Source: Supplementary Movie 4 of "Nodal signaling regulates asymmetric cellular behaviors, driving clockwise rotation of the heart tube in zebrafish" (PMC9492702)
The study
The authors film heart tube formation in living zebrafish embryos, when a flat cardiac disc made from left and right primordia becomes a tube. They follow single heart muscle cells and measure cell and tissue shape, and test what Nodal signalling does.

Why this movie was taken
It is part of the basic description and measurement in an embryo with no stated morpholino treatment, Tg(myl7:EGFP-CAAX), whose myocardial cell membranes carry GFP (shown in grey). Confocal z-stacks (2 µm steps) were volume rendered; dorsal view, anterior to the top. Recording began at about 19–20 hours post-fertilization, one stack every 10 min; the printed clock (h:min after recording start) runs from 00:00 to 09:30. Both panels show the same embryo. Magenta: one row ("array") of cells in the left primordium, chosen along the disc circumference. Left panel: blue lines mark the long axis of each cell in the row. Right panel: a black line marks the length of the whole row. Coloured dots: individually tracked cells. No scale bar is visible in the two frames seen.

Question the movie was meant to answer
How do the length of the cell row, the lengths of its cells and their arrangement change, if at all, over time?

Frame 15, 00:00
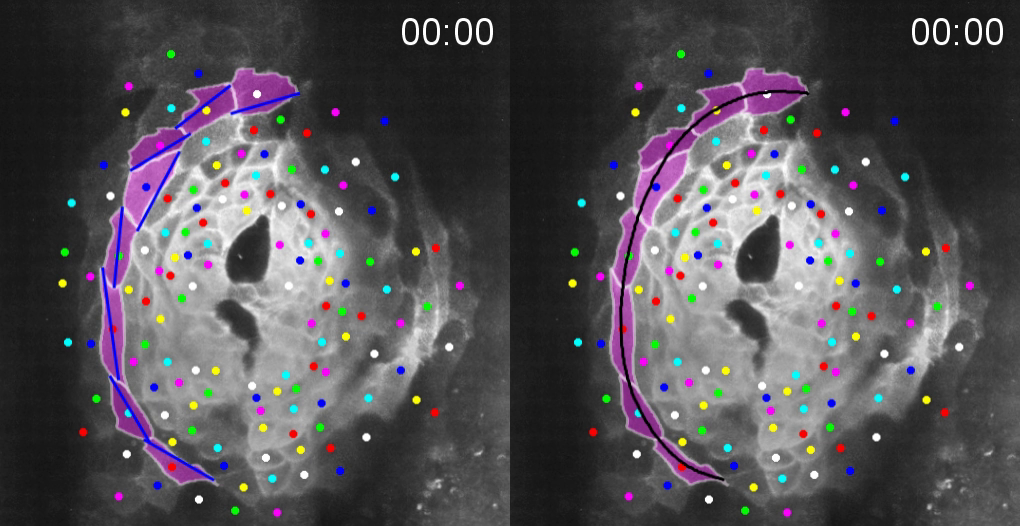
The heart is still a disc: left and right primordia of myocardial epithelium have met around the midline, and the left and right sides have yet to become a tube. The GFP-labelled membranes form a broad ring-like sheet around two dark openings separated by a narrow labelled bridge, so midline closure is probably incomplete. From other work, the endocardium, unlabelled here, gathers at the centre; central myocardium mostly becomes ventricle and the periphery atrium. The disc then turns and extends into a tube, with left-sided Nodal biasing its movements.

The marker reports myocardial identity and cell outlines. Its signal is stronger centrally than in many peripheral cells, which may reflect later differentiation at the rim, though cell packing and depth could contribute.

The experiment follows eight left-sided cells joined end to end around the disc's outer region. Most are already longer along the circumference than across it, especially the narrow cells along the left flank, and their long axes together trace the arc. If the row changes length, the cells themselves may stretch or shorten, or they may exchange neighbours and slip past one another. Comparing cell lengths and contacts with row length can separate these, but one frame cannot show which will occur.

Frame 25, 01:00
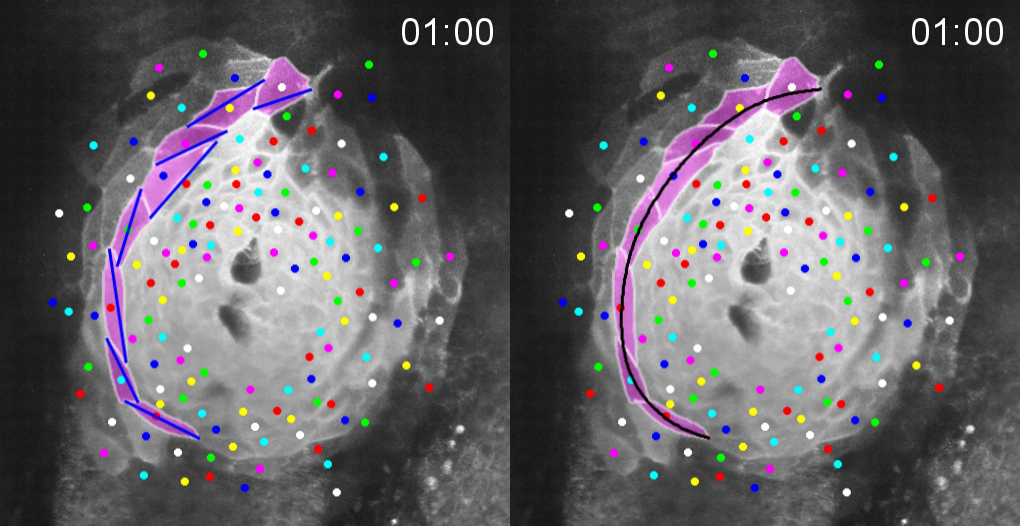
The left-sided row is shortening along the circumference even though its cells are not, on balance, getting shorter. The arc is roughly 8% shorter in this view, whereas the eight long axes add up to slightly more than before. The second to fourth cells from the anterior end have lengthened most. The cells fit more in by overlapping: neighbours that met nearly end to end on the posterior left flank now lie partly side by side. This favours cells slipping past one another, probably by remodelling their junctions. Tilting of the sheet could foreshorten the row, but would not by itself lengthen its cells.

The midline openings have also shrunk, especially the anterior one, so the primordia are still sealing together. Tracked cells on both flanks have shifted headward, which does not yet show disc rotation. GFP membranes are now clearer outside the row's anterior part, consistent with rim cells building up myocardial reporter, though depth could contribute.

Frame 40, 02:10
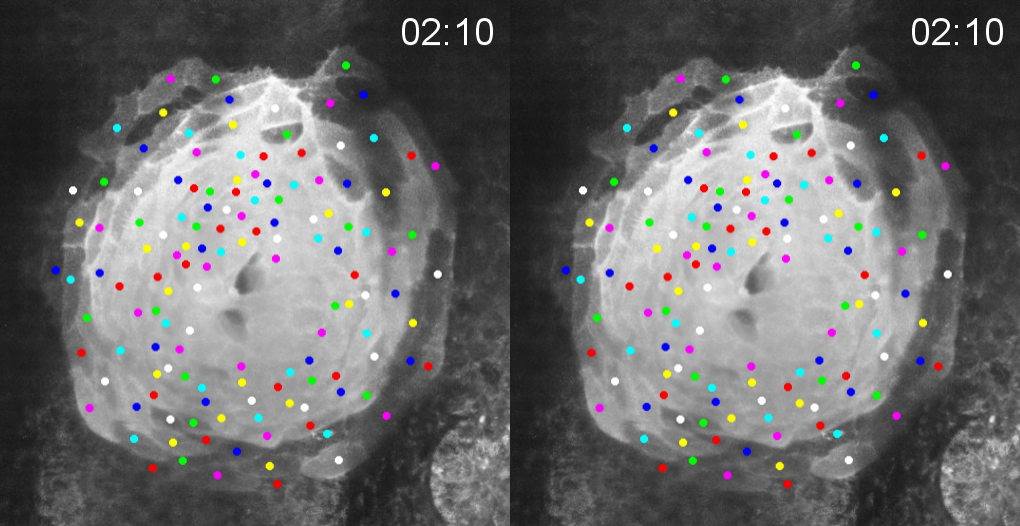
The left-sided row is still contracting along the circumference while its cells stay long. The row was about a tenth shorter when last outlined at 02:00, yet its eight long axes added up to only slightly less than at 01:00. Uniform tilting or cell shortening should have reduced both alike, so slippage between neighbours still fits best; the third and fourth cells, for example, lie almost side by side. By 02:10 the tracked cells at the row's two ends are closer, the anterior one having moved tailward and the posterior one headward.

The wider disc shows the same compaction along the body axis. Posterior cells and both flanks move headward, while the anterior edge moves back. Headward motion on both sides is still not clear rotation. The midline openings keep narrowing, so fusion continues. The posterior rim is now smoother and sharper, possibly as the disc's edge begins to curve. GFP is more even on the right flank, consistent with continued differentiation there.

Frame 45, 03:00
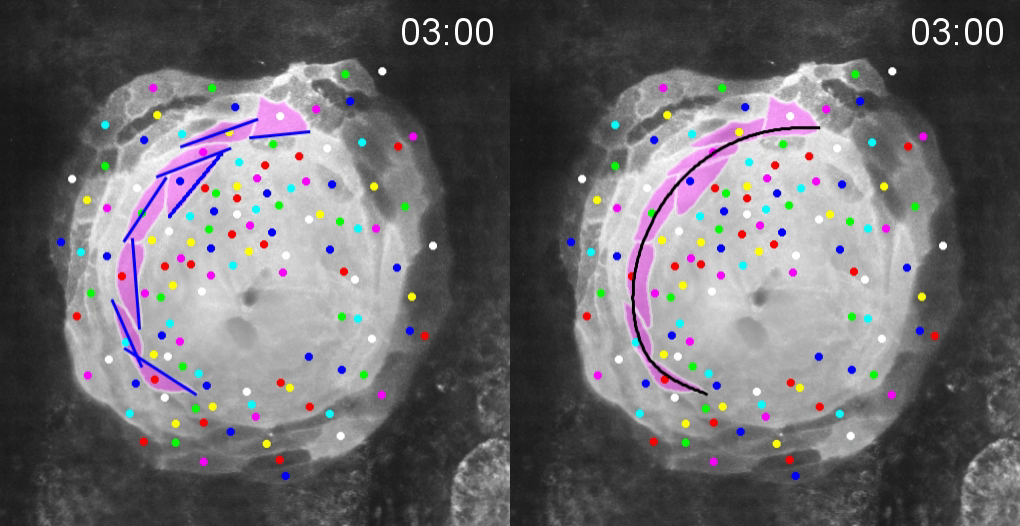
The left-sided row is still converging along the circumference, but its cells now shorten along with it. The tracked cells at its two ends come about 6% closer. The second and third cells draw together, as do the two most posterior ones, while the first and second move slightly apart, which even tilting would not easily produce. The third and fourth cells now lie side by side, making the row locally two cells wide. Between the outlines at 02:00 and 03:00, though, the row loses about 8% and the eight long axes about 6% of their total, which stays near one and a half times the row length. Earlier overlap is therefore kept, and most of this hour's shortening goes with shorter cells, or with a tilt that foreshortens cells and row alike.

Rim cells on both flanks move headward while central anterior cells drift slightly tailward, so rim and centre are shearing or the disc is tilting in depth; rotation remains unproven. Several tracked cells, mostly in the right posterior part, drop out of the set, possibly as that wall starts to sink or fold, though tracking failure could explain it. Midline closure looks uneven: the anterior opening shrinks, whereas the posterior one becomes broader but paler. A dim tracked cell inside the anterior rim gains GFP, consistent with continuing differentiation, though overlapping neighbours could contribute.

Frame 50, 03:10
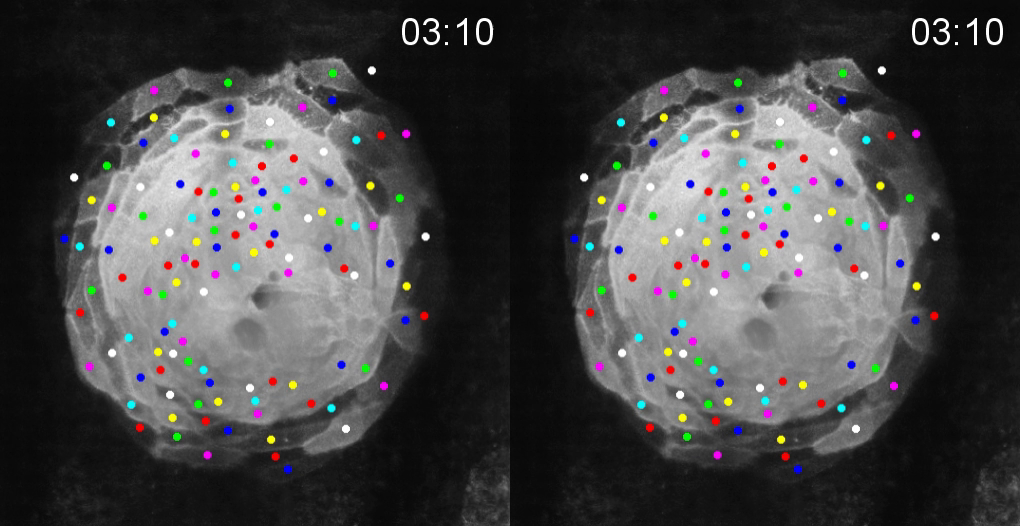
The left-sided row probably keeps converging, mainly at its ends. Its end-cell markers are about 7% closer, against 6% over the previous 50 minutes; the jump coincides with an abrupt change in image rendering, so this one interval may overstate the rate. The first and second cells draw together, as do the sixth and seventh, while the middle spacing barely changes. The first pair's earlier separation was therefore transient, which weakens its use as evidence against tilting. Cells are not outlined now, so lengths cannot be compared.

Outer rim cells on both flanks and posteriorly shift inward or headward, while most inner cells hardly move. This fits a rim drawing in around a steadier centre, perhaps as the edge begins to fold. Right rim cells move farther headward than left, and anterior right ones move leftward, hinting at asymmetric turning. A few more tracked cells drop out in the right posterior wall, which would fit folding there. Crisper membranes and darker midline openings reflect the field-wide contrast change, not new GFP or reopening of the midline.

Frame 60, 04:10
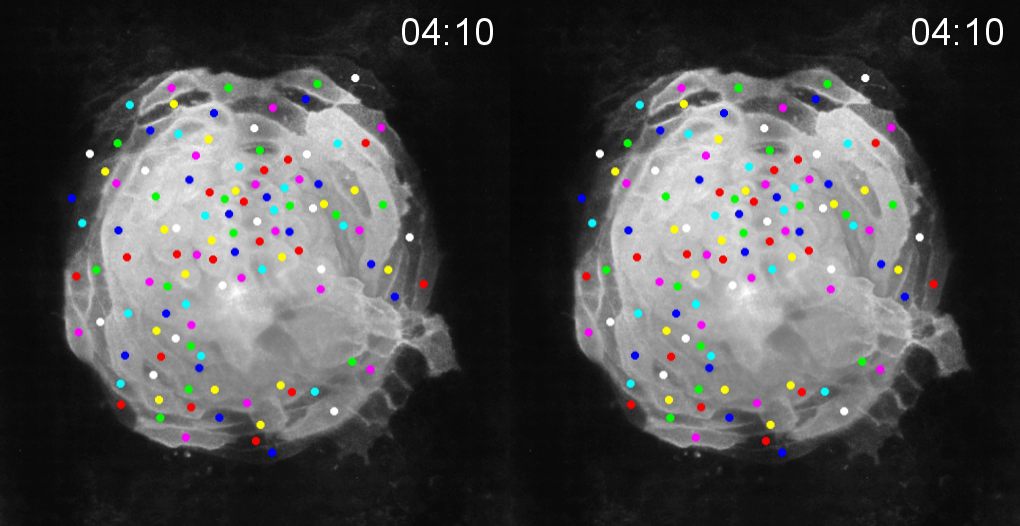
The left-sided row keeps converging, now mainly where its second to fifth cells meet, and its cells are changing length as well as position. Its end-cell markers come about 9% closer, and these neighbours crowd together while the two most posterior cells separate. This shifts the emphasis away from the row's ends, which I inferred from one interval. When outlined at 04:00, the second to fifth cells are stacked side by side, but the long axes total about 1.5 times the row length, no more than at 03:00, and their sum is about 6% smaller. The second to fourth cells shorten while the first and last lengthen, so slippage and cell shortening now act together; foreshortening could contribute.

Central cells now stream rightward, those nearest the midline openings also slightly tailward. The left flank moves headward and the posterior rim leftward, a first clockwise component, but the right anterior rim also moves leftward and the right flank mainly inward. This shear suggests the disc is becoming a cone whose centre tips to the right, rather than rotating rigidly; depth is unresolved. The openings shift right too and look paler.

More tracked cells drop out on the right and posterior sides, as expected if that wall is folding underneath, though tracking failure is possible. From about 03:20, GFP-positive right posterior rim cells brighten and project beyond the disc as its edge draws away, consistent with further myocardial differentiation, though exposure by that movement could contribute.

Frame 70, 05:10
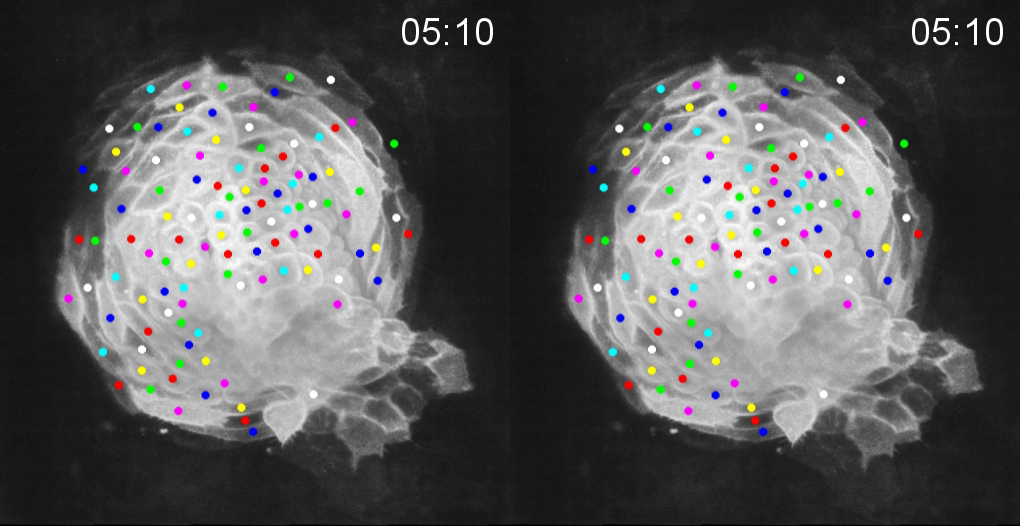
The left-sided row keeps converging, with the site of convergence shifting again. Its end-cell markers come about 8% closer; the first and second cells draw together, as do the fifth to seventh, while the already crowded second-to-fifth group keeps its spacing. At 05:00 the sixth and seventh cells lie side by side and the long axes total nearly 1.6 times the row length, up from 1.5 at 04:00, so slippage seems to spread along the arc. The cells shorten too: their summed length falls about 6% in that hour while the row falls about 10%, so shorter cells, or foreshortening, account for roughly half of the change.

Central cells continue rightward, those beside the closing openings also slightly tailward, while both flanks move headward and the posterior and anterior right rims sweep leftward. This again suggests a tilting cone, not rigid rotation. Right and posterior tracked cells continue to drop out of view, possibly because that edge folds underneath, as right-sided involution does in other work, though tracking failure could explain it.

GFP-positive rim cells now extend farther beyond the right posterior edge, consistent with myocardial differentiation there. Central membranes sharpen abruptly along with the background, so their clearer rounded outlines need not mean new cell doming.

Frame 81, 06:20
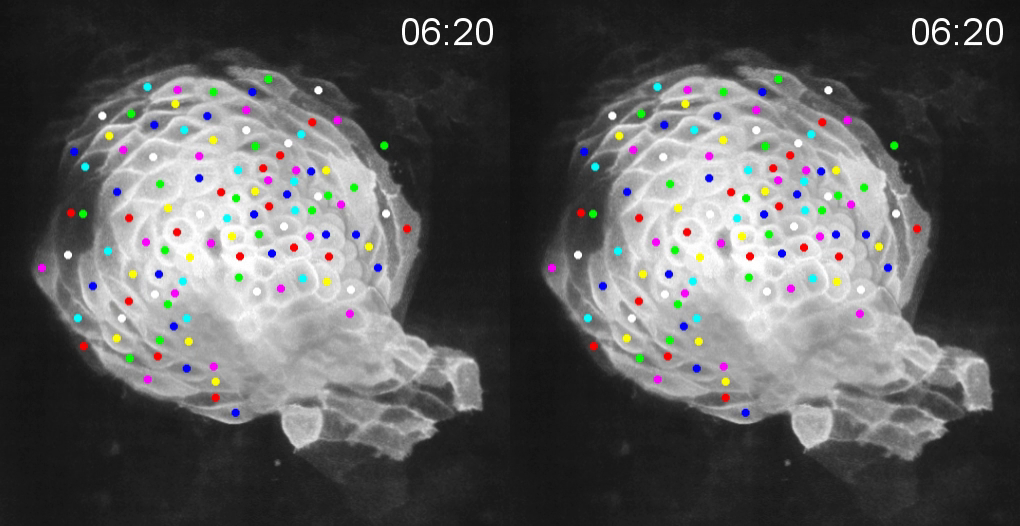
The left-sided row is still converging around the circumference, while the rim begins to sweep around the centre. The row's tracked ends come roughly 9% closer. When outlined at 06:00, its long axes totalled about 1.6 times the row length, slightly above 05:00, with cells overlapping in both its anterior half and its left-flank part. The row is about 8% shorter than at 05:00 and the summed cell length about 5% shorter, so a little more slippage and shorter-looking cells both contribute.

Central cells keep moving rightward, but the left posterior rim now sweeps outward to the left as well as headward. The leftmost rim cells end about 5–8% farther from the centre, whereas posterior rim cells near the midline come up to a tenth closer, so the rim turns clockwise as much as it draws away. The labelled heart with its posterior cluster goes from about 1.2 to 1.3 times as long as wide, consistent with a cone tipping and starting to draw out into a tube; tilting could contribute. The anterior rim still drifts leftward, so the motion is not simple rotation.

Another right posterior tracked cell disappears from the set, again consistent with the edge folding underneath, though unproven. GFP-positive cells beyond that edge look more elongated, perhaps pulled along with the moving rim. Rounded central outlines persist and strengthen gradually, making real apical doming somewhat more plausible.

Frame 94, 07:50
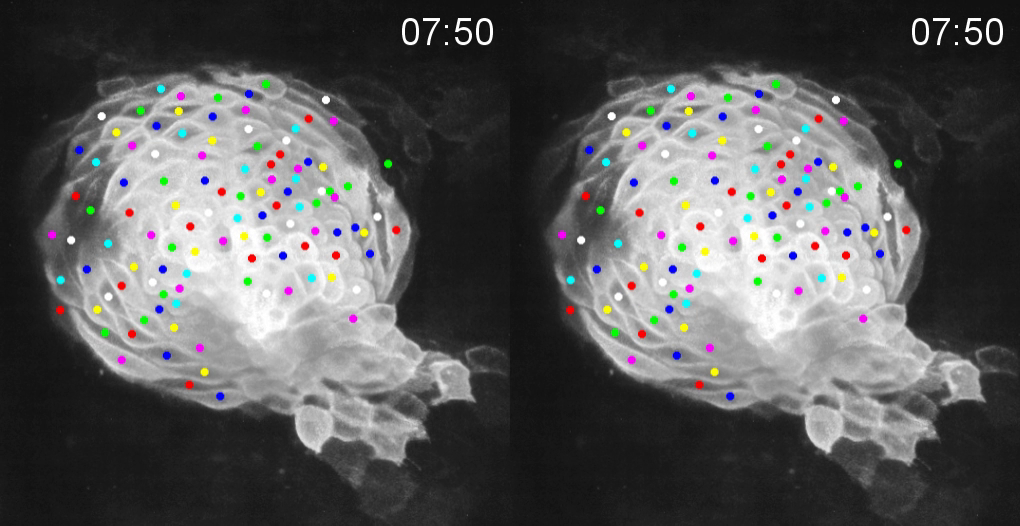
The left-sided row is still converging, but more slowly and mainly at its posterior end. Its end-cell markers come only about 3% closer over 90 minutes. The last two cells account for most of this as the final one moves headward, largely before 07:00, while the anterior cells nearly hold their spacing. When outlined at 07:00, the long axes totalled about 1.7 times the row length, so the accumulated overlap persists. The row was about 10% shorter than at 06:00 and the summed cell length about 7% shorter, so most of that hour's shortening goes with shorter outlines in several cells, through real shape change or foreshortening.

Left rim cells sweep headward, early in the interval, while the anterior left rim now edges rightward and the outermost right anterior cells tailward. The earlier leftward anterior drift has therefore faded, making clockwise turning, known from other work (PMC12539208), more plausible here. Central cells continue rightward, so they and the left posterior rim separate by only another 3–5%, a modest change consistent with tube extension. Right-edge cells move inward against them and crowd together, possibly as that flank folds.

Dim GFP-positive cells appear beyond the posterior cluster, probably newly differentiating myocardium.

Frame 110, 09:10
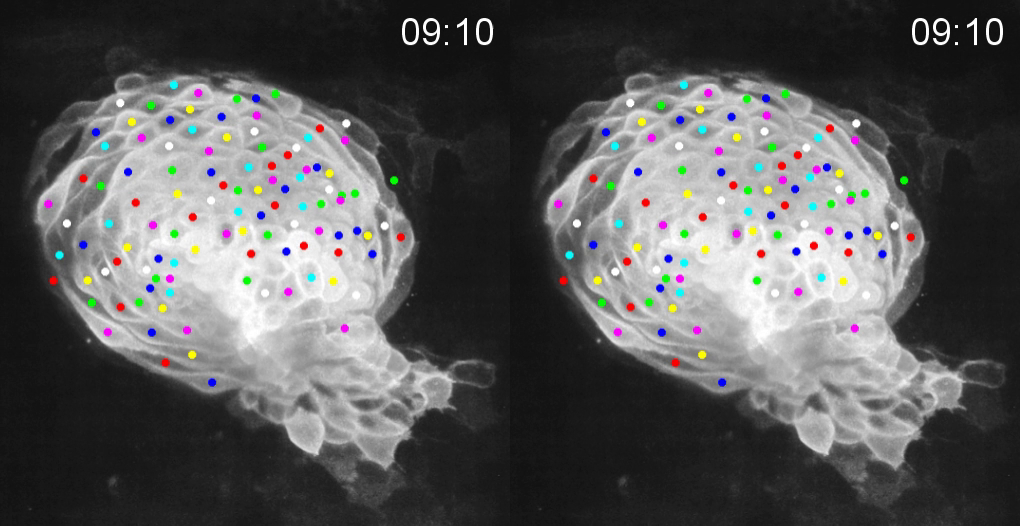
The heart's rim is now turning clockwise around a nearly still centre. Left-flank cells move headward, anterior rim cells rightward and right-flank cells slightly tailward, with the right posterior tracked cell moving left and tailward. This is the clearest rotation so far, though much slower on the right flank than the left. Central cells stop drifting rightward and barely separate further from the left posterior rim, so turning predominates over visible tube extension.

The left-sided row keeps compacting slowly at both ends: its end-cell markers come about 6% closer, through the first pair and the last two cells, while middle spacing hardly changes. Between 08:00 and 09:00 its drawn length changes little. The long axes still total about 1.6–1.7 times that length despite slightly shorter cells, so overlap persists but further slippage is less certain.

GFP-positive cells gradually appear outside the left anterior rim and sharpen in the loose posterior cluster, probably late-differentiating myocardium; movement into view could contribute.

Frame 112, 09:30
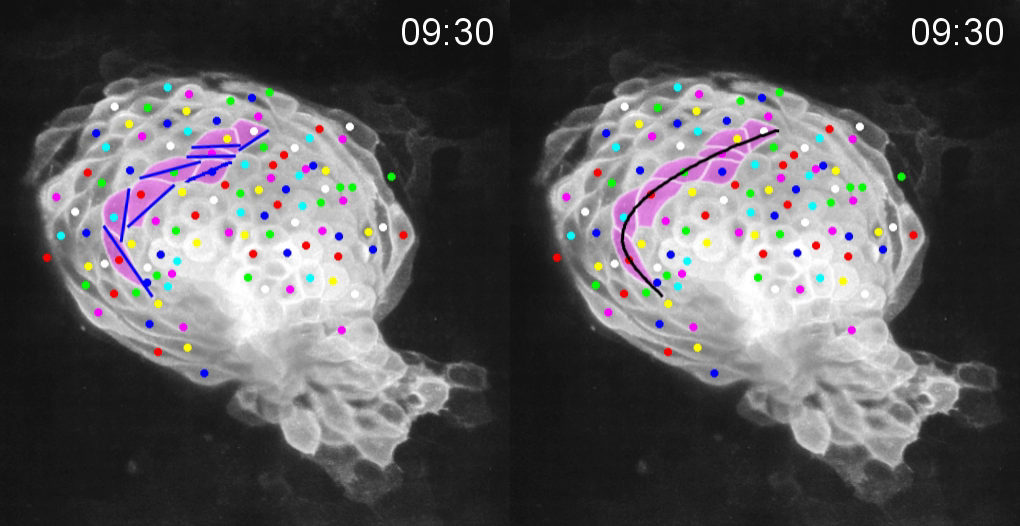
The left-sided row is still shortening slightly and rearranging locally. Its end-cell markers come only about 1% closer, within tracking error, but neighbour spacings along the arc sum to about 4% less, and the row outlined now is about 8% shorter than at 09:00. The sixth cell moves headward and draws nearer the fifth, mostly by 09:20, while the last two cells separate slightly. The long axes total about 1.7 times the row length. A chain that began nearly end to end is now a short, overlapping band of still-elongated but shorter cells, their summed length about a third below its start. Over the whole movie, neighbour slippage, probably through junction remodelling, and shorter cells therefore contribute about equally to the row's shortening, with tilting or folding probably foreshortening the later outlines.

The left flank keeps sweeping headward, fastest at its outer edge, around a nearly still centre, but anterior rim cells now move leftward and the right flank barely moves. The clockwise turn I described at 09:10 was therefore not sustained around the whole rim. Left flank and anterior rim instead converge at the left anterior shoulder, possibly as that wall curves. The heart ends the movie as a compact, incompletely extended tube.

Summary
Heart muscle cells form a cohesive epithelium, so the disc becomes a tube by moving and reshaping cells that stay attached. At 00:00 the left and right primordia surround two midline openings. The anterior one nearly closes by about 04:10; the posterior one becomes a pale pit, no longer resolved by about 06:00. The left-sided row contracts along the circumference throughout, fastest in the first three hours. Neighbours first slide past one another, then the cells' outlines shorten. The site of convergence shifts along the arc, so local rearrangements probably add up to narrow the rim.

From about 03:10 to 07:50, central cells move rightward while the left flank moves headward and the posterior rim leftward. The leftmost rim draws only modestly away from the centre, by a few per cent per interval after 05:10. The labelled heart, including its posterior cluster, goes from nearly round at 04:10 to about 1.6 times as long as wide at 09:30, consistent with a cone drawing out into a tube. Rim motion fits a clockwise turn, clearest by 09:10, but the anterior rim does not keep turning. GFP-positive cells accumulate beyond the right posterior edge from about 03:20, probably by continued differentiation. At 09:30 the heart is compact and incompletely extended.

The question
The row shortens to about half its starting projected length, with its eight cells going from a nearly end-to-end chain to an overlapping band. In the first two hours the row loses 17% while summed cell length rises about 4%, so rearrangement explains the early change. From 02:00 to 09:30 the row loses another 40% and summed cell length falls 35%, so shorter cells explain most of the later change. Summed cell length divided by row length rises from 1.2 (00:00) to 1.5 (02:00), then only to about 1.7 (09:30). Overall, rearrangement and cell shortening contribute about equally. Shortening is uneven: the first and sixth cells roughly halve, while the last ends slightly longer than it began. The direction of change is clear; its causes are partly resolved, because tilt may foreshorten late cells and this is one row.

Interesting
1. Central cells look like rounded, separate domes by 07:50 and 09:30. Their free surfaces may bulge as tension or adhesion changes. Confidence is moderate, since contrast also changed. Cross-sections with apical and junctional markers, plus myosin inhibition, could test this.

2. A loose GFP-positive cluster grows beyond the right posterior edge between about 03:20 and 09:30. In other work, atrial cells shift left and anterior of ventricular cells (PMC12539208), and a sheath of late-differentiating progenitors trails the prospective arterial pole (PMC5962599). The cluster is therefore more likely late myocardium joining the future arterial end than the inflow end. I am fairly sure it expands, but less sure why. Photoconverting unlabelled neighbours would separate new expression from migration, and a cell-cycle reporter would test division.

3. More than twenty tracked right and posterior cells disappear between about 02:20 and 05:30, while left-flank cells remain visible and move farther. One-sided folding may help turn the heart. Confidence is low to moderate, because tracking could have failed. Deep three-dimensional tracking could test folding. In the paper's southpaw-knockdown movie the heart stays more symmetric and its tube extends tailward, which fits a Nodal role in turning; the same tracking there could test whether the one-sided loss depends on Nodal.

